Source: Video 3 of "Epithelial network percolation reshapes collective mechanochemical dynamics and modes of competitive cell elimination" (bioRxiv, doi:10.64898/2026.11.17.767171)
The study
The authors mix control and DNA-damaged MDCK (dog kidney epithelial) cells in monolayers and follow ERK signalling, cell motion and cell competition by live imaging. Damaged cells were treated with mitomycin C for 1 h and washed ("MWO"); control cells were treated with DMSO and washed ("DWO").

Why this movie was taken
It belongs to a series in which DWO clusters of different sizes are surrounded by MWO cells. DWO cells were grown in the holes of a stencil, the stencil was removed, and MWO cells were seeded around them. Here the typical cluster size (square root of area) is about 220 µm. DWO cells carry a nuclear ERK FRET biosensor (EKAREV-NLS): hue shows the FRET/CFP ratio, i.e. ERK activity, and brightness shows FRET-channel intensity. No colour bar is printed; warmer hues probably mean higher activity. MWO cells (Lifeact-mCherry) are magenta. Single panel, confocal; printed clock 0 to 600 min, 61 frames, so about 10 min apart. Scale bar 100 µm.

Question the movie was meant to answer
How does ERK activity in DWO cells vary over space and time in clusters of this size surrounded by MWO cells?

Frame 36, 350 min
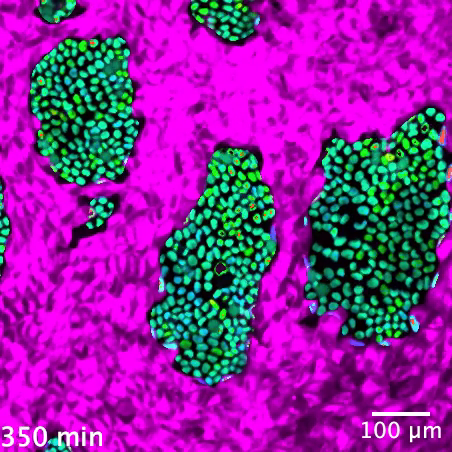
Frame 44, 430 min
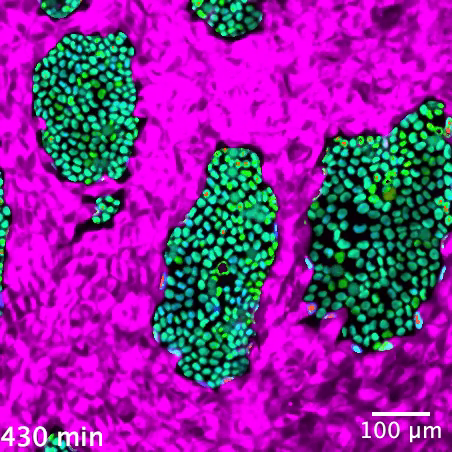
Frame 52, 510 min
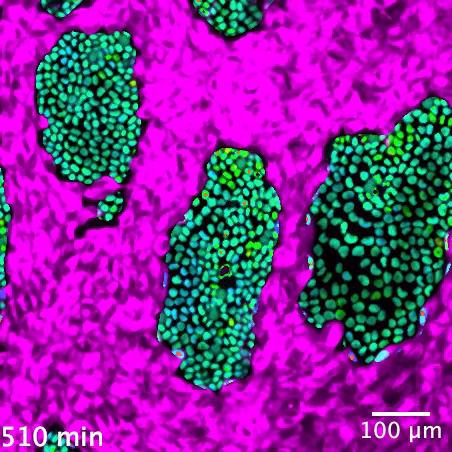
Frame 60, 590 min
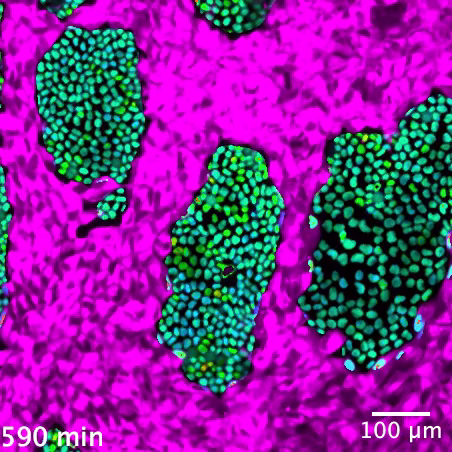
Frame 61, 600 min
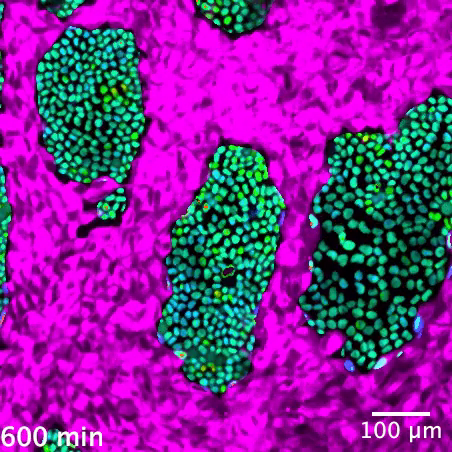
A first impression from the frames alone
The dark gap beside the invading MWO cell closes just before the clearest inward ERK pulse starts there. A dark, apparently unoccupied wedge lies between the MWO finger and the DWO corner through about 440 min. It looks largely closed by 460 min. At 470-480 min the DWO cells at this border switch on together, and the activity then moves inward by 490-500 min. New contact, DWO spreading into the gap, or a change in edge tension could have started the pulse. In other epithelia, stretch and EGFR ligands trigger ERK. Contact with MWO cells had existed for hours without a lasting response, so a change at the contact may matter more than contact itself. This is one event, and the dark wedge could be unlabelled DWO cytoplasm rather than empty substrate.

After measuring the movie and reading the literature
Cells spread, ERK fires, then gap fills
A burst of ERK signalling does start at one corner of an island of healthy cells and move inward, but the dark gap beside it mostly fills after the burst begins, and in 3 of the 4 bursts seen at that corner, this one included, cells there were already spreading, which is the usual pattern in these sheets.

What could not be tested comes first. There is no membrane marker, force readout or inhibitor in this movie, so neither the cause of the pulse nor whether the wedge was bare can be settled.

The pulse is real, as one event. DWO nuclei within about 55 um of the notch turn active at frame 48 (470 min); activity peaks further in at frame 49 and 110-140 um away at frames 50-51. Brightness does not fall and the background does not move.

The stated order is wrong. The wedge had lost about a tenth of its area by frames 47-48; most filling came at frames 48-51, and a wider box shows no net loss before frame 50. DWO nuclei moved in while magenta in the box fell, so MWO cells did not close the gap.

Motion came first. Corner cells drifted outward from frames 45-46, 20-30 minutes before ERK. The corner expanded at frames 43-46 and compressed from 48, deeper points following. This fits the known cycle of stretch, ERK and contraction. Expansion led ERK at 148 of 191 points here, 351 of 422 in Video 4 and 273 of 306 in DWO cells alone, with means outside a whole-field time-shift null each time. The effect is modest: 261 of 409 ERK peaks here followed expansion, 64% against 56% by chance.

Several results go against a simple story. The corner fired four times; expansion clearly preceded three, and the third, at frame 27, had almost none. Two pulses came while the corner was retreating. Border sectors showed no lead of outward motion over ERK. Two other gaps gave no consistent order. Only one of the four pulses began at the corner; in the others interior cells peaked first or together. The corner is the most repetitive site at one threshold, but it was picked after the fact, is sparse, and borders overall fire no more than interiors.

So spreading or edge tension, among the first reader's suggestions, remains plausible; closure or new contact as trigger is not supported. ERK helping cells spread into the wedge is a live rival. A speck in the wedge that changed colour with its neighbours hints that DWO cytoplasm was already there.

The paper calls such islands uniform and states the mechanism; Figure 6 concerns single MWO cells. Strain preceding ERK and waves from MDCK edges are well known. What remains is one further example at a damaged-cell border, with causation inferred.

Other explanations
(1) Gap closure or new contact as trigger: about 0.07. Most filling follows onset; 3 of 4 corner pulses had no matching closure; MWO did not advance into the wedge. Two other gaps, n=2, few nuclei, no consistent order: a slit closing over frames 29-35 had lobe ERK up at 28-29 and again at 32-34; a gap by the small strip narrowed fastest at 43-45, after ERK was up at 40-43. No null rate for closures was obtained.
(2) ERK drove the spreading into the wedge: about 0.18. For: filling follows ERK; the strip gap has the same order; the paper shows TPA/EGF extend lamellipodia at these borders. Against: outward motion precedes the visible rise; 10 min sampling.
(3) The wedge was never empty (open, not exclusive). A sensor-positive dot in the wedge, frames 16-30, turned green with its neighbours at 27-29, suggesting DWO cytoplasm. Residual green could not decide: wedge and another dark gap both have median 0 (display clipping).
(4) Nearby division or death: about 0.1. Large dim nuclei upstream at frames 44-46, none at the onset point.
(5) Focus, drift or display artefact: under 0.03. Purple/red border nuclei are colour mixing (inference) and were excluded.

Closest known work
Nearest opened: PMC10638131, review of ERK mechanosensing: in migrating MDCK, strain rate precedes ERK (3 min by cross-correlation in Hino 2020), ERK then drives contraction, and waves run away from the front at roughly 2 um/min. Same: cell line, order, edge-to-interior travel. Differs: free migrating front, not a border with damaged cells; my lead is 20-40 min at 10 min sampling. PMC8548211 (opened): ERK waves from MDCK leader cells after confinement release, EGFR-ligand dependent. PMC12377714 (opened): front-to-rear EGFR-Ras-ERK propagation in MDCK. Search only: PMC7892579. What is left as new: one example at a DWO-MWO corner. No paper found on gap closure at a damaged-cell border before an ERK pulse; searches match titles and abstracts only.

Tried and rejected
Closure before pulse: rejected with three thresholds and two boxes. Outward border motion as general trigger: no positive lead, although divergence from the same flow fields did lead ERK, so the flow itself works. Border as preferred source: near-border no more active than interior at 0.06, less at 0.05 (1.46 vs 1.73), slightly more at 0.08 (0.73 vs 0.53). Nuclear area and spacing as stretch measures in the corner: too few nuclei, noisy. Residual green as an empty-wedge test: uninformative. My first null ignored spatial correlation and was replaced by whole-field shifts. Video 2 and Videos 5-14 not opened.

